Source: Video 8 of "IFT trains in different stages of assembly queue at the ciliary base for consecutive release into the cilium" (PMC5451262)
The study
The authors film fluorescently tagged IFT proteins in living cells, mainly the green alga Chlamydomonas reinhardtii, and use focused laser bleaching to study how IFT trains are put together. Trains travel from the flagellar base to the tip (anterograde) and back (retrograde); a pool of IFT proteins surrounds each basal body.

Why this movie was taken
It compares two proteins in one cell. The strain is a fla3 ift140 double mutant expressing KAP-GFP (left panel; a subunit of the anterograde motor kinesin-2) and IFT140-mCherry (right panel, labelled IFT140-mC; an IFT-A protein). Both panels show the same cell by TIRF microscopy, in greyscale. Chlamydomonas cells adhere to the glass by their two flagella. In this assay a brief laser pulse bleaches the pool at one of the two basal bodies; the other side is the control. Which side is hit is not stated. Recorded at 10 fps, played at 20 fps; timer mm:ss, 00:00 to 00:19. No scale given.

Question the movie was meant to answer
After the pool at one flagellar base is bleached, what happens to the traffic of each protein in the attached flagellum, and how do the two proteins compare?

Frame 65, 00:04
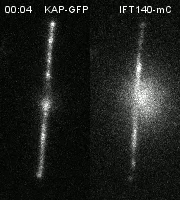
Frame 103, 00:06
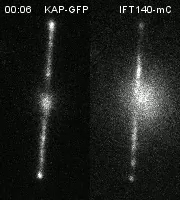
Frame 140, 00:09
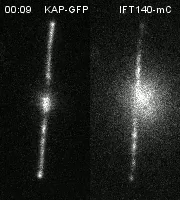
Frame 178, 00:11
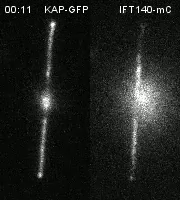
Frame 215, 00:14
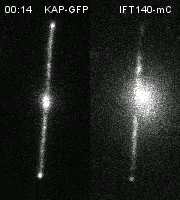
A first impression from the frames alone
KAP traffic resumes several seconds before IFT140 traffic after one pool is bleached. Seen: labelled outgoing traffic nearly stops after the pulse at about 4 s. A faint KAP train leaves the base near 7.6 s and crosses mid-shaft near 10.7 s with no IFT140 visible on it. IFT140 next crosses mid-shaft near 15.3 s, and a second train carrying both proteins reaches the tip near 18.6 s. Inference: trains are built from the basal pool, and kinesin-2 in that pool is exchanged faster than IFT-A. The first KAP trains may carry bleached, invisible IFT140, so a labelled motor could be joining a dark train. That would mean the motor and IFT-A join a train from separately refilled stores. Limits: one cell, a faint first train, and an IFT140 pool hidden by cell-body glow.

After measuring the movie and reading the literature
Motor signal returns before its cargo-complex partner
After the protein store at the base of one flagellum is bleached, trains carrying visible motor protein reappear a few seconds before trains carrying visible IFT140; the paper published this movie to show that, although in this clip alone the unbleached flagellum also has some trains with no visible IFT140.

The sequence is visible in this one cell, but it is the published point of the movie, and the clip alone is weaker evidence than it looks.

What speaks against comes first. Searching both flagella by one rule, 2 to 4 of 7 KAP tracks in the unbleached control flagellum also lack clear IFT140. Either mCherry is often missed there, where fixed IFT140 patches interfere, or some trains carry little of it. A KAP-only track is therefore not specific to the bleached side. A late upper track near 19 s also lacked IFT140, though its slope was unreliable.

Flagella are fed by trains assembled in a pool at each basal body. The laser hits the upper pool at 4.05-4.3 s: its KAP signal falls by more than half, the lower pool's by about a fifth. In the upper flagellum, 6 of 6 KAP tracks up to 6.55 s carry IFT140 at a ratio of 0.35-0.80. After a gap, tracks at about 10.9 and 12.9 s have ratios of 0.18 and -0.15, and those at 15.15 and 17.65 s have 0.38 and 0.33. A train at 14.45 s is marginal. Incoming IFT140 is visible during the gap. The lag is 4.2 s from the first KAP train, or 2.2 s from the second. A brightness step near 14 s does not affect fixed IFT140 in the shaft.

Two related movies agree, each with one KAP cell and one IFT54 cell. None repeats the KAP-IFT140 pair.

The best explanation is that the motor joins late and IFT-A early, so fresh KAP first drives trains with bleached IFT140. Dark IFT140 on those trains, and separate stores, are untested here. A faster pool exchange is not enough on its own: dynein refills its pool more slowly than KAP yet has the shorter gap. Green-tagged IFT140 shows the same long gap, against a tag effect.

The source paper states all of this. KAP-only trains came first in 42 of 49 experiments, and both proteins together in the other 7; Video 8 is cited and its legend gives ~2 s. Figure 7 marks and plots it, its supplement and Figure 8F draw the model, and the Discussion proposes separated queues. Later C. elegans work finds the same order, kinesin-II docking last and briefly. Nothing new remains beyond a small, unresolved mismatch in the stated lag.

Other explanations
1. IFT140-mCherry too dim to see on some trains. For: the control flagellum also has KAP tracks without clear IFT140, and the first KAP trains are faint. Against: 6 of 6 upper tracks before the gap carry it, including a faint one at 6.55 s; retrograde IFT140 is visible in the gap; green-tagged IFT140 has the same long gap of about 7 s in other cells. About 8% as the cause of the published lag, about 25% for these two tracks.
2. 'Early birds': KAP incompletely bleached, or fresh KAP swapped into trains. For: authors name it. Bleaching used 488 nm light, which should bleach mCherry less than GFP; that would shorten, not lengthen, the IFT140 gap (inference). About 5%.
3. Focus or movement. For: the KAP pool steps up near 13.7 s and the glow near 14.1 s. Against: fixed IFT140 shaft segments do not brighten then. Under 3%.
4. KAP moving on trains that lack IFT-A. Not separable here; about 3%.

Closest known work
PMC5451262 (source, opened): same movie, same observation, same interpretation, 49 experiments. Nothing is left as new.
PMC11043347 (opened, selected passages): C. elegans single molecules; IFT particle complexes wait about 2.7-8 s and kinesin-II 0.4-0.8 s before departure. Same order, different organism and method.
PMC11970479 (opened, selected passages): C. elegans; IFT-A and IFT-B reach the base on vesicles, motors by diffusion. Related to separate supply; no two-colour bleach gap.
Hibbard 2021 and van den Hoek 2022 seen only in a reference list; not opened.

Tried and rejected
A first scoring over all speeds did not pick out the faint trains at its threshold. The slow speed of KAP-only trains was rejected. The track near 19 s had an unreliable slope and was dropped; in hand tracing it carried no IFT140 (-1.7 SD), another result against clean co-labelling after recovery. Focus steps do not explain the order. Not possible here: IFT140 pool recovery (hidden by glow), tag swap, a third label, more cells.

